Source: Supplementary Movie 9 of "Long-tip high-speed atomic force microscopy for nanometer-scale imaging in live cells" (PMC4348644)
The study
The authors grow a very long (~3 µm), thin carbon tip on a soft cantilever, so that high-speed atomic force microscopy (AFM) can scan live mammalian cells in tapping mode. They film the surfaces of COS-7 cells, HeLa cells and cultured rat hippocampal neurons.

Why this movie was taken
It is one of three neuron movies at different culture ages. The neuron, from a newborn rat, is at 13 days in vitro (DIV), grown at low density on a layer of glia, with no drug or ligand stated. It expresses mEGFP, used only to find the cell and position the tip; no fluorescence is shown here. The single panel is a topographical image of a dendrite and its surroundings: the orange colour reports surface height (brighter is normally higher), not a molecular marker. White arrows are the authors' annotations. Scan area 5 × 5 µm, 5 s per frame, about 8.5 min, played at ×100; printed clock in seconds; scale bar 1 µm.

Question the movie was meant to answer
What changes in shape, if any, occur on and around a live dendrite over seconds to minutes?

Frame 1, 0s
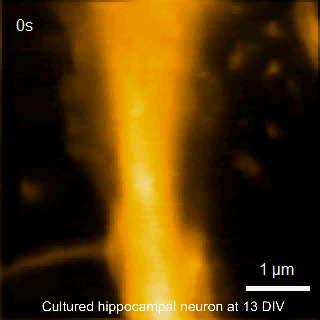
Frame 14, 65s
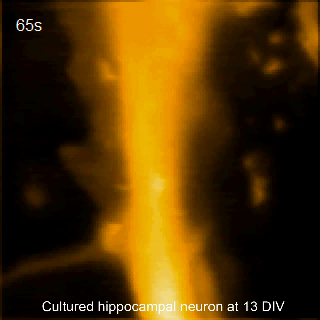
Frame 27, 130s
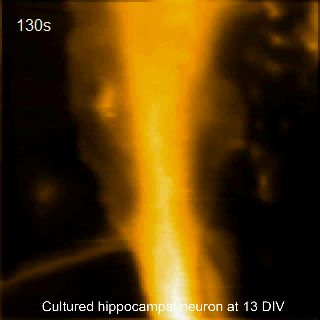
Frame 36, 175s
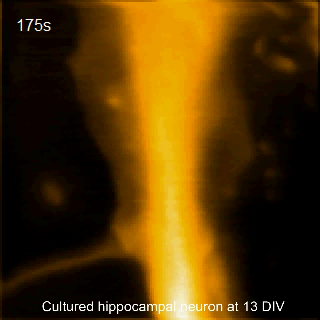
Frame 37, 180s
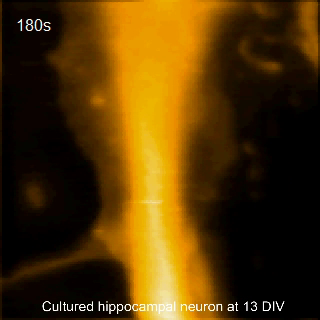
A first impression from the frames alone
The margin's leading bulge and the surface fold move in opposite directions along the dendrite. Seen: the most protruding part of this skirt is level with the mid-shaft at about 85 s, higher at 100 and 115 s, and near the upper shaft by 145 s. That is about 1.5 µm in a minute, away from the slender process. The fold rises around 35-40 s and shifts about 0.5-0.6 µm toward the process by 115-145 s, then stalls. The isolated mound beside the skirt hardly moves along the shaft axis in this time, so drift cannot explain opposite directions. The notes track the fold but describe the margin only as changing shape. Inference: a lateral protrusion wave may run one way while cortical flow carries the fold the other way, or two unrelated lobes may appear in turn. Known: lateral protrusion waves and retrograde flow are described in other spreading cells.

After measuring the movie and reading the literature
One skirt bulge on a dendrite spreads both ways
In one event on one living dendrite, a bulge on the thin membrane skirt sank in the middle while its edge advanced away from it in both directions at about 35 nm/s, and a fold on the skirt moved about half a micrometre the opposite way to the upward front; whether the spread was actively driven or passive is untested.

A dendrite at 13 days in culture carries a thin membrane skirt. The first reader thought its leading bulge ran 1.5 µm up the dendrite while a surface fold slid down. Part of this holds. Everything below rests on one clear event in one dendrite, and the cause is untested: the movie has no actin label, drug or force control.

The long journey is wrong. The most protruding point hovers near y 86-106 in frames 22-26, then jumps to y 42 in frame 27, where a separate burst appears and later drifts downward. The reader's own refutation test succeeds for this part.

Before that, a real sweep occurs. A pointed lobe projects at mid-shaft from frame 14. An upper front climbs 1.0-1.1 µm by frame 22, and a lower front, which the reader missed, descends about 0.6 µm from about frame 17.5, while the centre retracts. Arrival times give 32-36 nm/s up and 33-42 nm/s down at three edge thresholds, raw or registered; a fourth, higher threshold loses the order. Common drift cannot send fronts in opposite directions.

The fold is real: it moves 0.48 µm toward the slender process, mostly in frames 18-25, then stalls. It coincides with the upward front, but one coincidence shows no coupling. Steady cortical flow fits poorly, because the fold moves along the dendrite in one start-stop step.

I favour active protrusion spreading both ways along the edge, at about even odds. The upper front starts before the centre sinks, which favours it. Against it, skirt area measured from the shaft rises only 3-4% between frames 18 and 22 and brightness 1-4%, so passive sideways redistribution remains a serious rival. Row-lag correlations were inconsistent.

Repeats are weak. A two-way spread around frames 71-88 has arms that are not simultaneous, and the other margin shows one-way fronts. Neither other neuron movie has a comparable skirt. Two COS-7 movies gave no clear split, though insulin-treated edges show tilted protrusion bands, and my cytochalasin trace was not a clean control.

The authors describe only a sheet-like ruffling structure; Figure 6b skips 80-115 s, when the split happens. Splitting bulges that travel laterally are known in motile cells, as cited in PMC3914813, and actin blobs split and move both ways in fly dendrites (PMC6168249). What is left as new is the place. The next test is edge kymographs with F-actin and Arp2/3 labels, with CK-666, on many skirts, without the tip.

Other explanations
1. Passive flattening with sideways redistribution of membrane or cytoplasm (about 0.3). For: centre sinks as flanks rise; shaft-relative area and brightness are almost conserved. Against: the upper front starts before the centre retracts; fronts are sharp and steady for about 25 s.
2. Independent lobes appearing in turn (about 0.1 for the whole episode). For: correct for the frame-27 lobe; the arms start about 2 frames apart. Against: monotonic arrival in both directions in frames 14-22.
3. A one-way lateral wave with cortical flow carrying the fold the other way, the first reader's idea (about 0.05). For: fold and upward front do oppose, and 14 nm/s resembles the HeLa flow in the paper (about 13-15 nm/s). Against: the edge goes both ways; the fold moves along the dendrite rather than inward from the edge, and starts and stops.
4. Drift, raster or tip artefact (about 0.05). Against: raw and registered agree, and opposed fronts of about 11 px/frame cannot come from common drift. Mechanical triggering by the tip is untested.

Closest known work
Nearest, PMC3914813 (opened by passage): cites Machacek and Danuser for random bulges that split and travel laterally along a lamellipodium edge in different directions ('V-state'), and Doebereiner for lateral waves. Same: bulge, split, opposite lateral travel. Differs: motile cells. The Machacek original could not be opened.
PMC6168249 (opened by passage): actin blobs in fly dendrites move both ways at 1.4 µm/min (~23 nm/s) and split. Differs: F-actin in the shaft, no skirt edge.
PMC5372798 (opened by passage): hippocampal actin waves at 1-3 DIV toward neurite tips. Differs: early stage, along the neurite.
PMC4805541 (abstract only): early neurite actin waves widening the shaft.
PMC4348644 (source, opened by passage): ruffling skirt, not analysed.
Left as new: the place only (skirt of a 13-DIV dendrite), with one clear event.

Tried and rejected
Single 1.5 µm travelling bulge: rejected, the path breaks at frame 27. Drift as cause: rejected. Area accounting as proof of active protrusion: withdrawn, because the mound-frame gain largely disappears when measured from the shaft edge. Brightness integral: only a display proxy for height and includes the fold. Row-lag correlation: r 0.4-0.6, long-range lags inconsistent, one of wrong sign. Threshold 75: order lost, probably because it falls inside the skirt relief. Recurrence at frames 71-88: not a clean repeat. CytoD kymograph: edge-speed SD 1.44 versus 1.32 in control, dominated by a jump near frame 60, so my measurement gives no clean drug control. Upper right margin: unreliable because of bright debris.

